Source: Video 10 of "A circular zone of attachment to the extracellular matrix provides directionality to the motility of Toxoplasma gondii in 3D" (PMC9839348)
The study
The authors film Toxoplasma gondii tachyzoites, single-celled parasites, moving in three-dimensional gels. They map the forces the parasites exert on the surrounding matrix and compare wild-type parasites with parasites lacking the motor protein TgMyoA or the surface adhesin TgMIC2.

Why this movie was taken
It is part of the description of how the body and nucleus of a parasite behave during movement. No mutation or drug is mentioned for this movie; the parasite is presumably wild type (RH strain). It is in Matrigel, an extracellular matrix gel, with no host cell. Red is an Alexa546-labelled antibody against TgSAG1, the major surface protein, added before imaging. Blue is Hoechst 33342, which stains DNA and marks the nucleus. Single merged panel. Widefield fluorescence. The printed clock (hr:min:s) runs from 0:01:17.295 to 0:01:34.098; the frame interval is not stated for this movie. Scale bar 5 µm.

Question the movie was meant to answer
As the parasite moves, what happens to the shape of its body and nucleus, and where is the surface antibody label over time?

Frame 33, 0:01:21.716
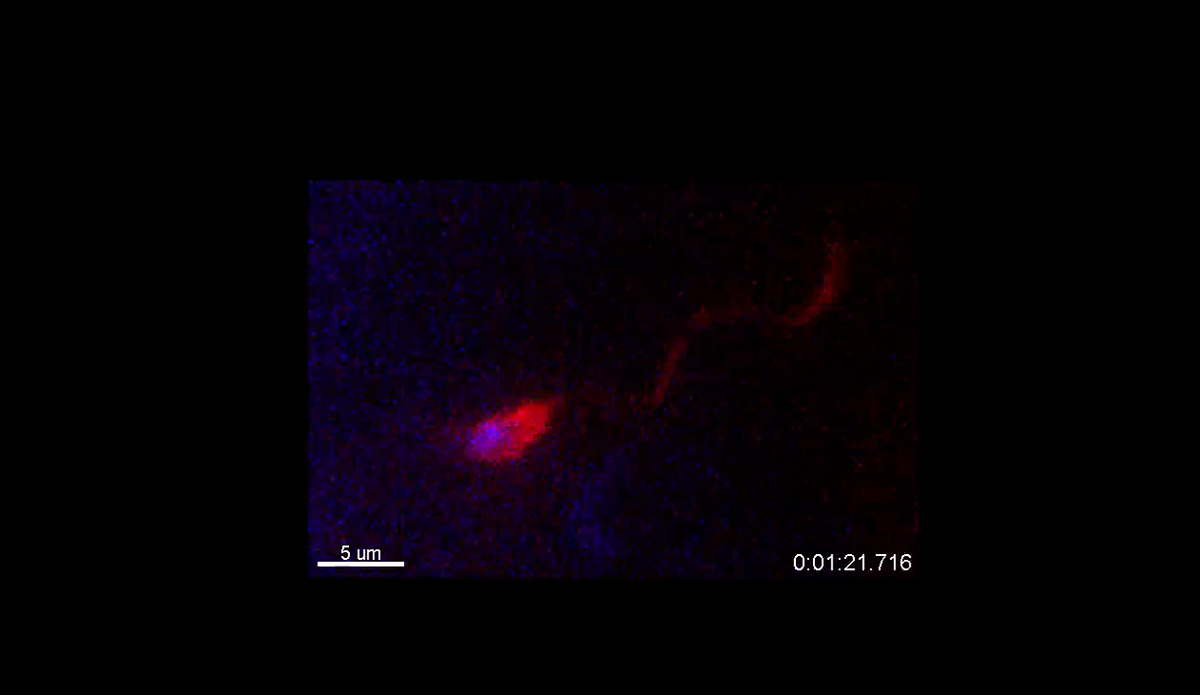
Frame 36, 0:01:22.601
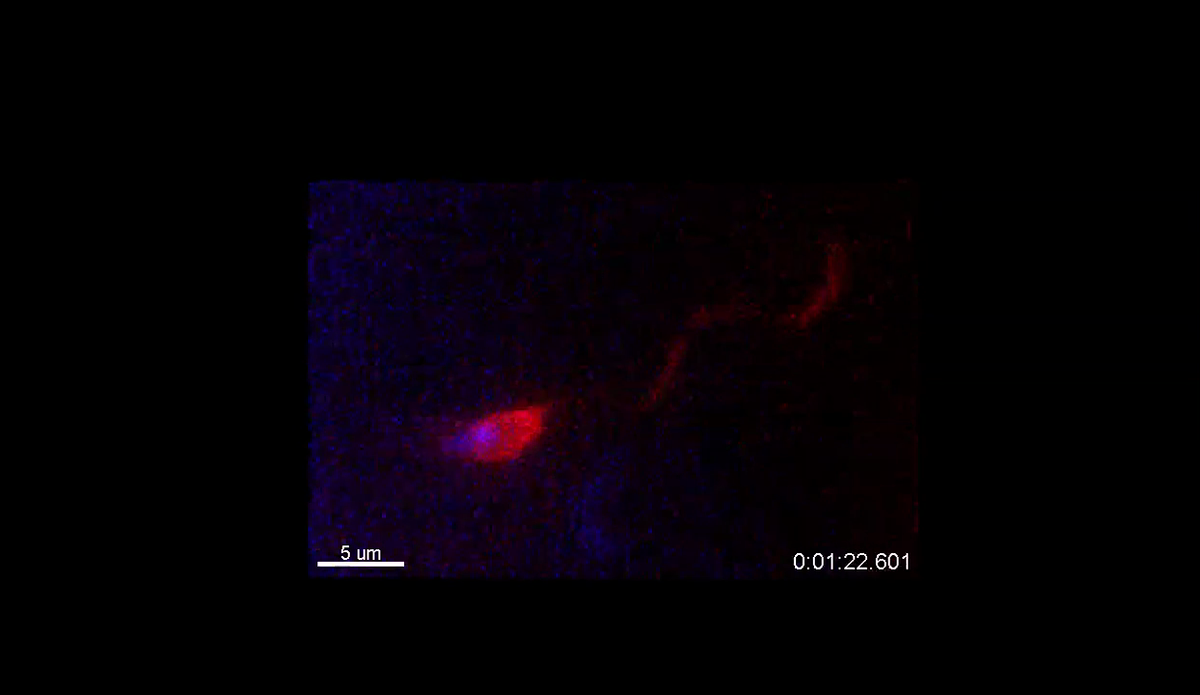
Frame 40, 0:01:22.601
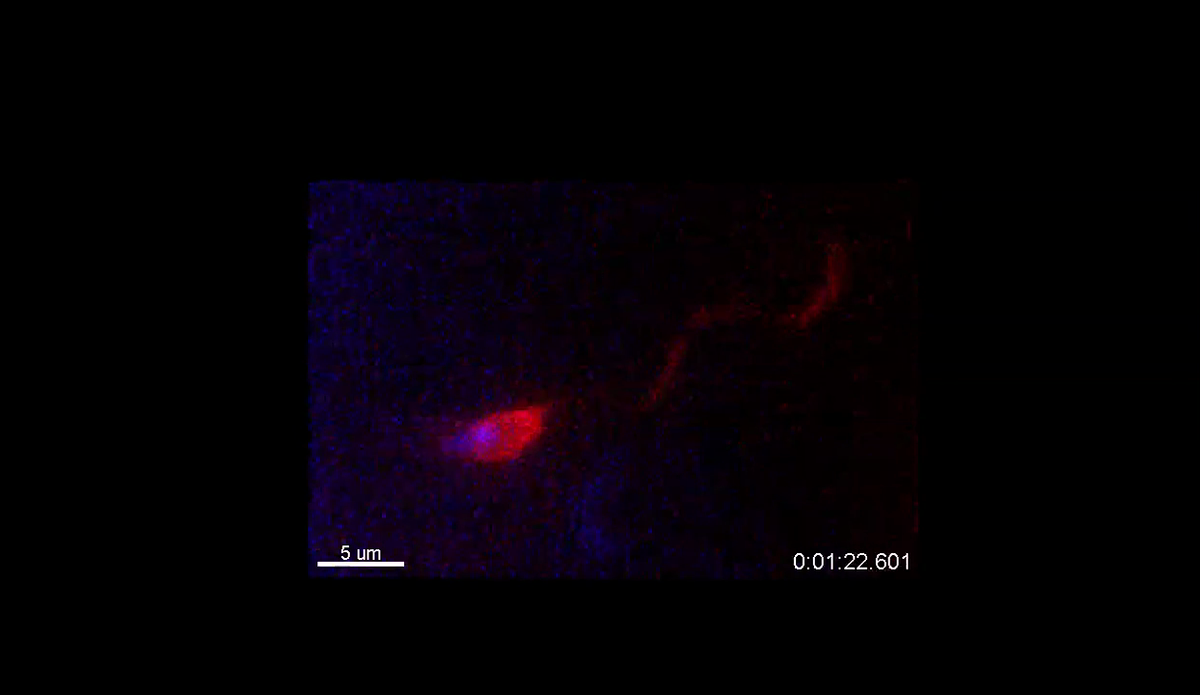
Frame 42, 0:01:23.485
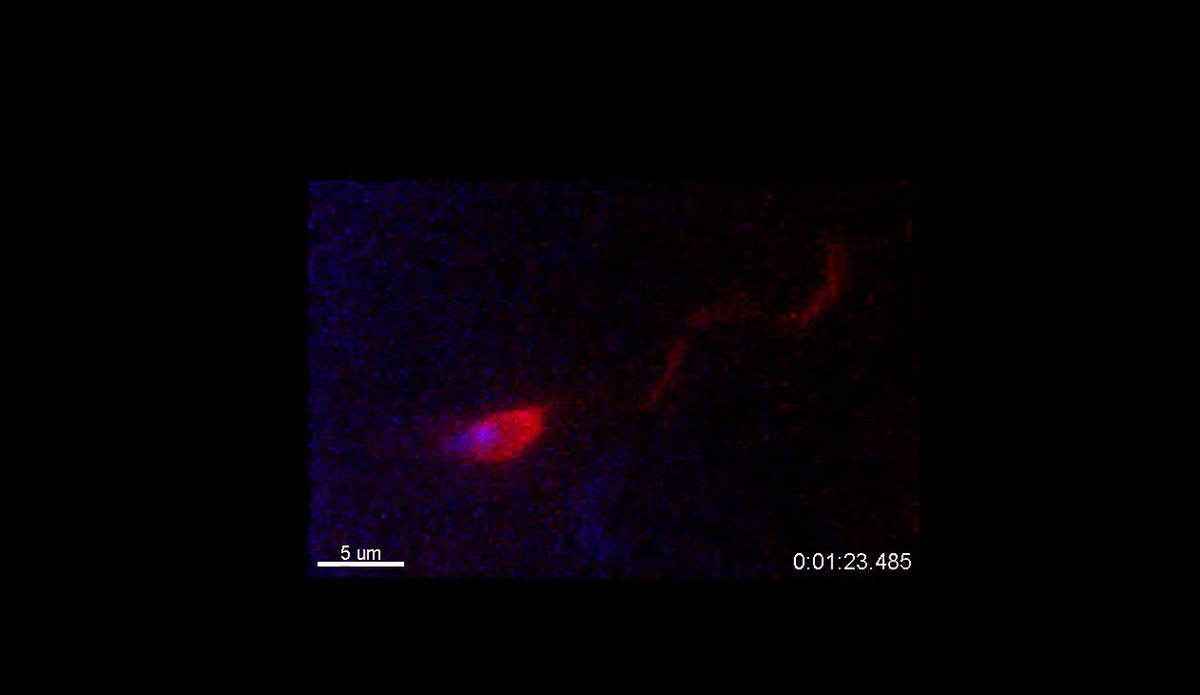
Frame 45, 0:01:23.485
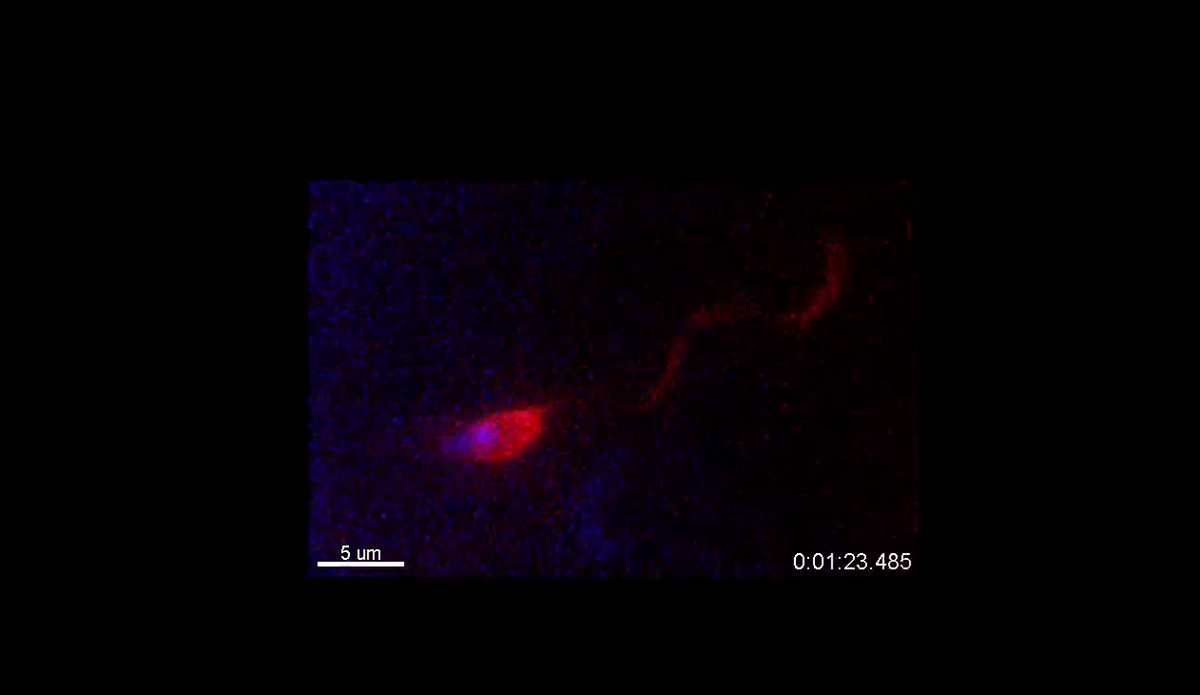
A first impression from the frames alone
The nucleus draws out forward, moves ahead of the labelled rear and becomes compact again within a few seconds. Seen: at frame 36 a dim, narrow Hoechst extension appears ahead of the bright mass. By frame 48 most DNA signal has moved ahead of the strong label while the rear advances much less, and by frame 60 the nucleus is blunter and wider. The order is what passage through a narrow opening would give: tip first, bulk next, rounding last. The nucleus moves relative to the labelled rear, so the cell is not translating as a rigid body. Inference: the nucleus is pulled or pushed through a tight place and recovers its shape quickly. The elongation rests on one exposure.

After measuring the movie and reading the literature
Parasite nucleus stretches while crossing a tight spot
In this one parasite the nucleus becomes longer for about two exposures (roughly 3.5 seconds) while crossing a spot that stays still in the gel, then becomes compact again, which is what the authors themselves measured in nine parasites and published.

What could not be tested comes first. One view of one parasite cannot exclude a tilt of the nucleus, cannot say whether it is pulled or pushed, and does not resolve a waist: width profiles along the nucleus are flat. No other movie I opened has a nuclear stain.

What is seen is a single nucleus (1 of 1) making a single crossing. The 119 frames contain 11 exposures. The width-to-length ratio is 0.70-0.74 in three exposures, 0.52 and 0.61 in the next two, and 0.72-0.77 in the last six. With real background noise added back, frame 47 is more elongated than earlier exposures with probability 0.90-0.96 and than later ones with 0.99-1.00; frame 59 is weak against earlier ones, 0.75-0.88. Most of the change is in length; thinning alone is within noise. Smearing by movement cannot produce it: even the full between-exposure shift gives only 0.66. Area and total signal stay steady, so focus loss is unlikely.

The nucleus elongates as it crosses the front edge of the bright label, which at 60% of peak stays within about 0.4 µm in the gel, although a lower threshold drifts with the dim front of the cell. The share of DNA beyond it rises from 0.21 to 0.38, 0.78, 0.91 and 1.0. This label is being swept backwards, so distance from label to nucleus does not itself prove non-rigid movement.

The body constriction is visible in both wild-type brightfield movies opened and not in sampled frames of the one TgMIC2-knockout movie, in line with Figures 1C and 6A.

The source paper reports the finding. Its text gives ratios of 0.93 outside and 0.50 inside the constriction, in nine parasites and 21 constrictions, plotted in Figure 5E. Figure 5 supplement 2 shows this same parasite with the constriction marked. Figure 7A and its supplement show repeated dips in wild type and none in TgMIC2-knockout parasites. My compact values are lower than theirs, probably through blur and thresholding (inference). Nuclear squeezing at the junction during host cell entry was described earlier in PMC6893294.

So the observation holds for elongation and return, and the interpretation agrees with the authors' larger counts rather than being proved by this movie. Nothing is new. The dim leading front at frame 47 is also what passive squeezing would give.

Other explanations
1. Roll or tilt of an already elongated nucleus. For: the nuclear axis turns from 130 to 163 degrees before and during the change; mainly length changes, with width poorly resolved; compact ratio is never 1. Against: it must coincide with the crossing and reverse, and the authors find the change confined to constrictions. About 0.08; cannot be excluded without volume data.
2. Motion smearing. Tested: smearing the frame-35 nucleus by the full between-exposure shift (14 px) lowers the ratio only to 0.66 and widens it, against 0.51 measured; realistic smears (1-7 px) give 0.68-0.69. About 0.01 as the whole cause.
3. Noise, focus or compression. Noise injection above; area and intensity stable; the elongated nucleus also appears in the authors' separate Hoechst panel at 83.23 s, which is the same exposure series, not an independent cell. About 0.01 for the frame-47 elongation.
4. Label sweeping. The bright area falls from 10.2 to 5.7 µm2, so growing distance between nucleus and label does not by itself prove non-rigid movement. It does not explain the nuclear shape.

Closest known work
PMC9839348 (source, opened): same phenomenon, same movie; nothing is left as new.
PMC6893294 (opened, passages): nucleus squeezed at the tight junction during Toxoplasma host cell entry, with an F-actin push-pull model. Same: nucleus deforms at a ring. Differs: host cell entry, not movement in gel.
PMC11934331 (opened by keyword): tachyzoite and bradyzoite motility; no passage on nuclear deformation returned.
PMC5473411 (TgMIC2 null in 3D): abstract opening only, not opened.

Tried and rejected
A check used a wrong scale and its red-edge figures included the scale bar; redone in a check. The noise patch in a check contained the scale-bar text and overstated noise; redone in checks. A local waist at the fixed spot was looked for and not found. Thinning by itself was tested and is not significant in this movie. Motion smearing was simulated and rejected as the whole cause. Distance from label to nucleus was dropped as proof of non-rigid movement. My first version's wording that the dip is clearly present in two exposures was too strong: frame 47 is firm, frame 59 is weak against earlier exposures. Literature searches found nothing closer.

